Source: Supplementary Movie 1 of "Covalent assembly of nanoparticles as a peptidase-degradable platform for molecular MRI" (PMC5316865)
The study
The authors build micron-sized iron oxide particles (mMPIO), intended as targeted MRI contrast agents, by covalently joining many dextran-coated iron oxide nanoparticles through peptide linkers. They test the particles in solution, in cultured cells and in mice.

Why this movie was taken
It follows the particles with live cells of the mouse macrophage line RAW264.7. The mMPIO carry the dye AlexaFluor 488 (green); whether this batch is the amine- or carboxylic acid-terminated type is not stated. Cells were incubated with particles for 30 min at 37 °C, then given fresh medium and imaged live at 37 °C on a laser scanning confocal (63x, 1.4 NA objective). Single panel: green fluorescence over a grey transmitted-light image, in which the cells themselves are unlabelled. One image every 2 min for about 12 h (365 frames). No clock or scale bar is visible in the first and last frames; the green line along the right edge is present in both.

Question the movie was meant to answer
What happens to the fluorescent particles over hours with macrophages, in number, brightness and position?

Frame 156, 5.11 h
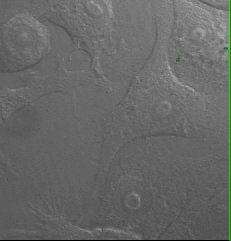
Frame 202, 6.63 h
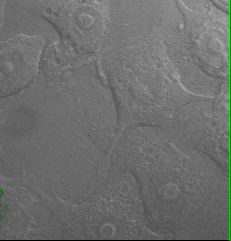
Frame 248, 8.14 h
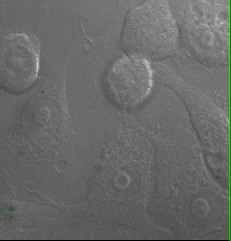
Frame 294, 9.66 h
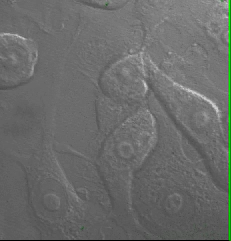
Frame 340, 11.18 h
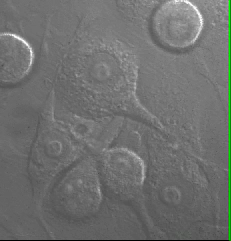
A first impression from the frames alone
A cell arriving late from outside the imaged field holds many mMPIO while long-imaged residents hold few. Seen: from 6.63 h the lower-left cell brings in a patch of scattered puncta, still present at 8.57 h and noted at 8.84 h, while several resident cells show almost none. Inference: this cell received the same pulse but probably less laser exposure, so it is a natural bleaching control. Its retained signal would be expected if illumination caused part of the loss in residents. The drifting aggregates cannot rule this out, because they also spend little time in the beam. Against it, other newcomers such as the granular and lower-right cells carry few particles, so cell-to-cell variation in uptake is a real alternative.

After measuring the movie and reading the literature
One late-arriving macrophage brings extra green signal
One of five macrophages entering the view late brings much more green signal than the cells already there, mostly a faint haze and one bright clump, and the other four are nearly empty, so the movie does not show that laser light rather than digestion dimmed the other cells.

The decisive tests cannot be run here: there are no unexposed fields, no longer imaging interval and no record of where this cell was before it appeared. What follows is one cell.

Macrophages fed green-labelled iron oxide particles lose their visible spots over hours, which the authors read as digestion of peptide linkers. The first reader saw a cell arrive late with many particles and asked whether it had escaped the laser.

The arrival is real. Green signal enters the lower-left corner at 6.4-6.6 h, leaves near frame 238 and returns at frames 246-270. Its box averages 7,366 units per frame in frames 194-231, against 18-119 in other corners, while spots elsewhere fell from 6.3 to 0.47 per frame.

It is not a cell with many countable particles. The patch is a bright aggregate at the field edge, two or three lasting puncta and a broad haze. The haze texture barely repeats between frames, so its speckles are not particles. The haze outlasts the aggregate. It may be dispersed dye, out-of-focus particles or autofluorescence; one channel cannot decide.

The count speaks against the laser idea. Of five cells entering after about 3.3 h, one is rich. The other four hold 0-0.41 spots per frame, like the central resident at that time (0.22). Sparing from the laser should have favoured all five, if they carried similar loads, which is unknown.

Brightness is mixed. One followed punctum, about 1,190 units, matches bright resident spots at the start (median 888), which favours sparing. But the median of all compact spots in the patch is 459, and the right-edge entrant's is 469, near contemporaneous levels (411). No fading is detectable after entry, but 20 frames is too short, and a slope pooled across visits does fall.

The paper already tests bleaching: non-cleavable particles lose about 10% by 12 h while cleavable ones fall to about 0.43, and an unphagocytosed particle stays bright. The limits are 163 frames rather than 365, and one image. Bleaching is therefore an unlikely main cause, though not excluded as a contributor.

Uneven uptake by a subset of RAW264.7 cells is published, and free aggregates drift past until at least frame 313, so late feeding is possible. Uneven loading is my preferred explanation (about 60%, inferred; uptake was not seen).

The published montage crops out most or all of this corner, and its '1h' to '12h' panels seem to span about 7.8 h of movie time; both were matched by eye. Nothing new remains beyond one undiscussed cell.

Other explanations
(1) Laser sparing (bleaching a substantial part of resident loss): about 12%. FOR: the best followed punctum matches the brightest resident spots at the start; the D-peptide control had 163 frames at 5 min against 365 here; the photostability control is one image; free aggregates spend few frames in view. AGAINST: 4 of 5 entrants are empty, and the right-edge entrant's spots (median 469) resemble contemporaneous, not starting, brightness; D-mMPIO lose about 10% by 12 h while L-mMPIO fall to about 0.43. Newcomer puncta show no detectable fade within visits (slope -0.003 +/- 0.007 and -0.002 +/- 0.009 per frame, SE), but resident total signal (-0.017 +/- 0.0015) includes threshold drop-out, and both bleaching and digestion predict decline, so this test does not discriminate. (2) Slower digestion in this cell: about 13%; fits, no direct evidence. (3) Autofluorescent or dying cell plus adherent aggregate: about 13%. Spread, ruffling shape and puncta moving with the cell argue against; a rounded body with similar speckle is in Supplementary Fig. 23. (4) Pure compression or illumination artefact: about 2%; signal moves with the cell, though fine texture is codec-limited.

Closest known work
Nearest for the bleaching question: PMC5316865 (source, opened) - same particles and loss, with bleaching controls; it does not compare entering and resident cells. Nearest for the preferred explanation: PMC3632606 (opened, passages) - internalized microparticles in RAW264.7 are not distributed equally and tend to be taken by a subset of cells; differs in polystyrene Fc-coated particles and endpoint imaging. PMC9618187 (opened, passages) - continuous imaging of J774A.1 macrophages lowers LysoTracker Red, mainly by bleaching; different dye, not particles. PMC2703801 (opened, passages) - automated beads per macrophage; its 'heterogeneity' concerns bacterial strains, only loosely related. Left as new: nothing beyond one undiscussed cell at the edge of this movie.

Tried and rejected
Counting speckles as particles: rejected, weak texture persistence. Aggregate glare as sole source: rejected, haze outlasts it. Pooled slope across visits (-0.012 +/- 0.002 per frame), which would favour fading after exposure: not used as evidence, because it comes from the between-visit step and identity across the gap is unknown. Within-visit slopes: too short (about 20 frames) to separate bleaching from digestion. Claim that newcomer spots in general keep starting brightness: narrowed to one followed punctum, since the all-spot median is 459. Whether the movie is a crop of a larger scan: unsettled, so 'less exposed' is an assumption. Literature searches found no newcomer-versus-resident bleaching test; they cover openly licensed titles and abstracts only.

